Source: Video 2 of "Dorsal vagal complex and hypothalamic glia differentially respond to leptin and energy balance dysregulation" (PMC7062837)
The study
The authors ask whether astrocytes of the dorsal vagal complex, a caudal brainstem centre for feeding control, carry the leptin receptor and take part in leptin's effects on food intake, and whether diet and obesity matter.

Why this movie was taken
It is the representative recording from a male Sprague Dawley rat on standard chow; a companion movie shows a high-fat-diet rat. A living 300 µm slice shows a mixed field of neurons and astrocytes in the medial nucleus tractus solitarius. Both cell types are loaded with the calcium dye Cal-520 (brighter when cytoplasmic calcium rises). Astrocytes were identified with a second dye, SR101, in separate images, so cell type is not marked here. Single panel, confocal; the colours appear to be an intensity scale (purple low, red high), though no key is given. Leptin (100 ng/mL) was perfused for 30 s; its onset is not marked. Capture is stated as 1 frame per second and the movie as three minutes, which does not match the 341 frames, so timing is uncertain. No scale given.

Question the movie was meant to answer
Does calcium change in cells of this field during the leptin challenge, and if so, in which cells and when?

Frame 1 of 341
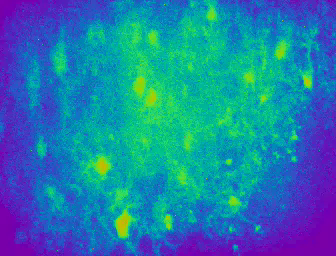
The medial nucleus tractus solitarius receives vagal afferents carrying gut signals about fullness, and its neurons pass these on to circuits that limit eating. Astrocytes wrap the synapses, clear glutamate and potassium, and signal largely through calcium released from internal stores, typically over seconds. Neurons admit calcium through voltage-gated channels when they fire, usually giving faster transients. Leptin, secreted by fat, is known to act on this nucleus through a receptor best known for JAK2-STAT3 signalling; faster effects on membrane currents or calcium have been described in some neurons. The brief leptin pulse tests whether cells here respond within seconds to minutes, directly or through neighbours.

At the start, perhaps before leptin arrives, a scattered minority of cell bodies holds the strongest Cal-520 signal, including two adjacent somata near the centre and two strong ones lower in the field. Other somata are dimmer, and the diffuse signal between them probably comes from fine processes and out-of-focus cells. Cal-520 brightness also depends on dye uptake and depth, so a bright soma need not have high calcium or be active. Some cells taper or extend a short process, but shape alone cannot separate neurons from astrocytes. This frame is therefore a baseline for each cell, and only later changes can reveal signalling.

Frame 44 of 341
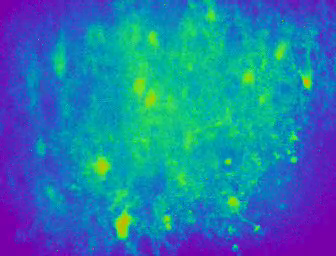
The field is still at rest: no cell body shows a clear calcium rise, and no wave passes between neighbours. The lower central cell, the right-hand soma and the strong cells lower in the field keep nearly the same Cal-520 signal, so their calcium is probably being held steady, with pumps and exchangers balancing leak and entry. Such stability argues against large, slow oscillations in these cells over this stretch, though brief or small transients, particularly in fine processes, could escape notice.

The clearest change is a loss: the upper-right soma and another soma at the top edge each lose about a tenth of their signal steadily, and the upper cell of the central pair dims a little. The small soma at the right margin ends slightly brighter, and thin processes, such as the one linking a lower-right soma to a small spot, look sharper. A slow change of depth, carrying some cells out of the optical section and others into it, explains these mixed differences better than signalling. Because leptin onset is unmarked, this could be the pre-leptin baseline or a delay before any response.

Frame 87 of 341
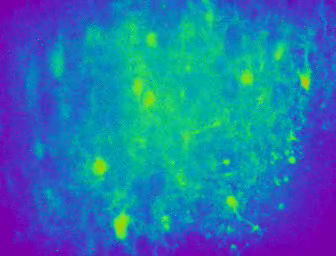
No cell fires a clear calcium transient, and no wave spreads between neighbours; instead, Cal-520 signal sinks in many cells. The upper-right soma and the soma at the top edge keep losing signal and have faded most. The large soma near the lower edge and the round one above and to its left lose their strongest signal, and the central pair, the left somata and the diffuse signal around them dim slightly. The soma at the right margin and the right-hand soma inward of it stay about as bright.

A shift of the slice, with some dye bleaching or leakage, probably explains most of this: the field slips sideways in one small step early on and then creeps, and a branching process near the centre becomes more distinct without its surroundings brightening. A real fall in resting calcium remains possible. In other work, leptin hyperpolarises some neurons of this nucleus, which would reduce calcium entry, but a decline shared with the diffuse signal, with no clear onset, is weak evidence for that. Any later rise should be judged against this sinking baseline.

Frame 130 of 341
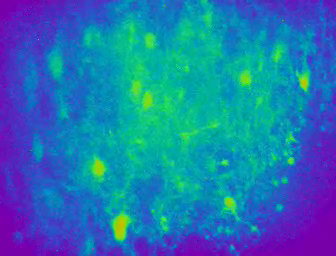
The cells now diverge slowly, without a sharp transient or a wave. The large soma near the lower edge dips a little further, then regains Cal-520 signal from about a third of the way through and keeps rising; the lower-right soma with the thin process dips and recovers in much the same way, and the round soma gains less. The upper cell of the central pair and the soma above it dim. The somata along the left side and the right-hand soma stay near their lowest level, and the diffuse signal does not rise.

Bleaching cannot reverse, so it cannot by itself explain the earlier dip in the lower cells. A modest calcium rise in a few cells is possible, perhaps through slow store release or sustained entry. However, the recovery comes while the field is still sliding, and a faint soma at the lower edge clears at the same time, so a focal tilt favouring the lower field may explain much of it. With leptin onset and cell type unmarked, this is at most a candidate response, which a continued rise independent of drift would strengthen.

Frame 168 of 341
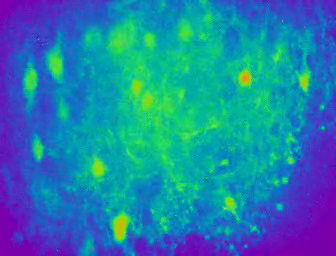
Calcium is now probably rising in a subset of cells, and they start almost together, the strongest candidate response so far. Within about a dozen frames of one another, from roughly frame 135 to 147, the broad soma near the top, the somata along the left side, the upper cell of the central pair, a compact soma near the top and the right-hand soma inward of the margin cell all leave a flat baseline. The left-margin soma emerges from near background first and fastest; the right-hand soma starts gently and then climbs steeply near the end. The lower central cell, the round soma, the large lower soma and the lower-right soma hold steady, so the gain is selective, although the diffuse signal also begins to creep up.

Near-common onsets on opposite sides of the field, without a front moving from cell to cell, suit a shared trigger better than spread between neighbours. That trigger could be leptin arriving in the bath, or a common synaptic or mechanical input. Slow, sustained rises suit store release followed by calcium entry in astrocytes, but prolonged neuronal firing could look similar. The slice hardly moves sideways during this stretch, and steady cells lie among the rising ones, so a focus change is a less likely explanation, though a slow one could add to the gains. The large lower soma levels off, weakening its earlier candidacy. Leptin's unmarked onset leaves its role unproven.

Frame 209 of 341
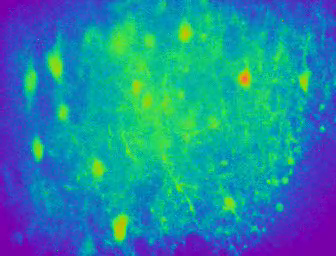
The calcium rise now matures differently in each responding cell. The right-hand soma climbs until about frame 180, then keeps a high Cal-520 signal, so calcium entry or release probably balances pumping, as in store-operated entry or sustained firing; a single action potential would decay sooner. The left-margin soma and its upper neighbour peak at about frame 185 and then ease slightly. The compact soma near the top, already climbing, keeps rising to the end, as does the lowest left soma, while the small soma on the left gains most in the second half. Such varied slopes and peaks suit each cell handling its own stores, channels and pumps after a near-common start.

The central pair, round soma and large lower soma hold roughly steady or dim slightly, but the diffuse signal and some fine processes brighten modestly, so the gain is no longer confined to somata. A small body at the lower-right edge also begins a slow rise. Focus may still be changing: the central branching process gives way to rounded bodies, and long fine processes sharpen below it. Since the field barely moves sideways and the right soma's plateau stays in place, a real calcium rise remains the better reading there; leptin remains an unproven trigger.

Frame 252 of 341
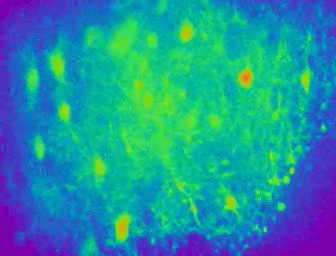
The right-hand soma sustains its raised calcium throughout this interval. Its Cal-520 signal stays near its peak with hardly any decay, so entry or release still appears to match pumping. The compact top soma reaches its own plateau early and holds, which suits a maintained state better than a passing transient.

Elsewhere the responders diverge. On the left, the lowest soma near the margin dims while the small soma above and inward of it climbs to a plateau, and the upper cell of the central pair fades slightly. Cells that began rising together are therefore clearing calcium at different rates, or leaving the optical section differently.

A small round body at the lower-right edge rises strongly and is still climbing at the end, as do nearby spots and a spindle-shaped swelling on a lower process. They could be varicosities, swollen processes or stressed cell fragments accumulating calcium. The slice slips slightly at about frames 214–220, when these bodies and the lower-right soma brighten in a step, so part of their gain is optical; the lower-right soma gains little afterwards. The edge body's further smooth climb after the slip is better evidence for accumulation. No wave links the cells, and leptin remains an unproven trigger.

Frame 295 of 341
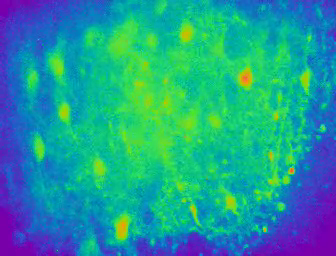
The right-hand soma still holds its raised calcium: its Cal-520 signal stays near its peak with almost no decay, so sustained entry or release, or impaired clearance, remains likely. The top soma and the large lower soma hold too. The upper two left somata slowly ebb, as if clearance slightly exceeds entry there, while the small left soma stays on its plateau.

The main change is at the lower-right apparent edge, where the small round body climbs through the whole interval without levelling off. Several nearby spots, some strung along thin processes, and the spindle-shaped swelling on a lower process brighten more gradually. These could be active varicosities, but round bodies at an apparent tissue edge also suit injured processes failing to extrude calcium, which would need no leptin. The slice hardly moves sideways now, so lateral drift does not explain their climb.

The lowest left-margin soma recovers some signal, so bleaching alone cannot explain its earlier dimming, while the round soma below and inward of it fades a little and blurs. The diffuse signal also rises, perhaps from fine processes, but one lower process fades along its upper length as its lower part strengthens, so a slow depth change may contribute. No wave links the cells.

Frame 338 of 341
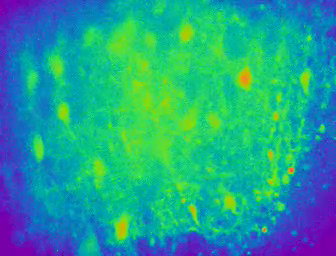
The right-hand soma is probably starting to come down from its calcium plateau: its Cal-520 signal weakens slightly but remains well above its level before the jump. Pumps and exchangers may now be outpacing entry or release. However, the top soma, the large lower soma and the upper two left somata also dim modestly, while the lowest left soma and the diffuse signal hold or rise. Such a decline shared by several somata suits a slow depth change, with some bleaching, at least as well as several cells recovering together.

The edge bodies behave differently. The small round body at the lower-right edge and a smaller one below it keep gaining through most of the interval and level off only near the end, and an upper bead along the row of processes also gains. Continued accumulation at this apparent edge favours injured processes over active varicosities, though neither is proven.

No wave links the cells. The near-simultaneous rise of the right-hand, left and top somata remains the best candidate response, but their cell types and link to leptin stay unresolved.

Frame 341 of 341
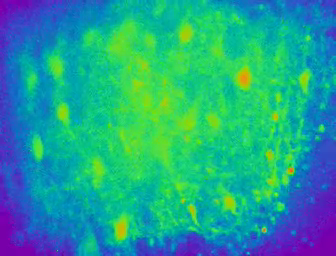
The cells did not visibly change over these last few frames. The right-hand soma still holds its raised calcium, so the movie ends before it recovers; any decline from its plateau has not become clear enough to tell active clearance from focus shift or bleaching. The slight loss of Cal-520 signal in the large lower soma and the small edge bodies is shared and no larger than frame-to-frame flicker, so it says little about calcium.

Across the movie, the best-supported event is a slow, sustained rise that begins almost together in several separated somata, on the right, along the left side and near the top, while neighbouring somata stay flat. No wave passes between them. That pattern suits a selective response to a shared trigger better than a signal spreading through a coupled astrocyte network. Leptin could be that trigger, but without the pulse time, a vehicle control or the SR101 identities, this recording alone cannot show that, or say whether the responders are astrocytes or neurons.

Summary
The medial nucleus tractus solitarius combines vagal fullness signals with hormones such as leptin. Its neurons usually raise calcium by firing, and its astrocytes largely by store release.

No cell showed a clear transient through frame 130; many dimmed as the slice slid, and the upper-right soma faded most, largely before frame 120. From about frames 135 to 147 several separated somata began to rise almost together: the left-side cells, a broad and a compact soma near the top, the upper central cell, and the right-hand soma inward of the margin cell. Other somata among them stayed flat. The right-hand soma reached a plateau by about 180 and was only slightly lower at 341. Two left somata peaked near 185 and slowly ebbed, and the lowest left soma dipped and partly recovered. The diffuse signal climbed from about 145 to the end. Small edge bodies rose from about 160 and climbed until shortly before the end. No wave crossed the field.

Frames appear to come in near-duplicate pairs, so the movie probably holds about 170 images, which fits three minutes at one image per second. The somatic rises would then begin about 68–74 s in, and the right-hand soma would plateau at about 90 s.

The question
Partly. Calcium probably rose in a subset of cells, starting near frames 135–147. The slice barely moved sideways then, and steady somata lay among the rising ones, so focus alone is an unlikely explanation. A slow depth change could still have added to the gains, especially in the left-margin and broad top cells, which emerged from near background. Near-common onsets suit a shared trigger such as leptin reaching the slice.

The movie does not show whether the responders are astrocytes or neurons, because SR101 is absent. Nor can it place the rise relative to the leptin pulse, or show that leptin caused it. The companion high-fat-diet movie also shows slow, lasting rises in a few somata, but they start at different times and its diffuse signal does not rise; it is not a vehicle control.

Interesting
1. Separated somata start almost together but rise, peak and decline differently. A shared stimulus acting on cells with different receptors, stores and pumps would do this; I am moderately confident of the timing, not of the cause. Variable responses are known elsewhere: glutamate raised calcium in most but not all astrocytes in mouse slices of this nucleus (PMC12858143), whereas leptin alone did not mobilise calcium in a glioma line, even with added receptor (PMC7371863). Volumetric imaging with SR101, a timed pulse and a vehicle control, then tetrodotoxin, would separate direct glial from neuronal responses.

2. The right-hand soma keeps high calcium for over 150 frames. This could be store-operated entry, prolonged firing or failing clearance. I am fairly confident that it persists, but not of the mechanism; store depletion or entry blockers would test it.

3. Small round bodies and beads near the lower-right apparent edge climb steadily, together with the diffuse signal. A slip at about frames 214–220 adds a step to the edge bodies, but the climb continues after it. Injured processes accumulating calcium seem likelier than active varicosities, with low to moderate confidence; fine processes, depth change or swelling could raise the diffuse signal. A viability dye, leptin-free recordings and a calcium-insensitive reference dye would help decide.

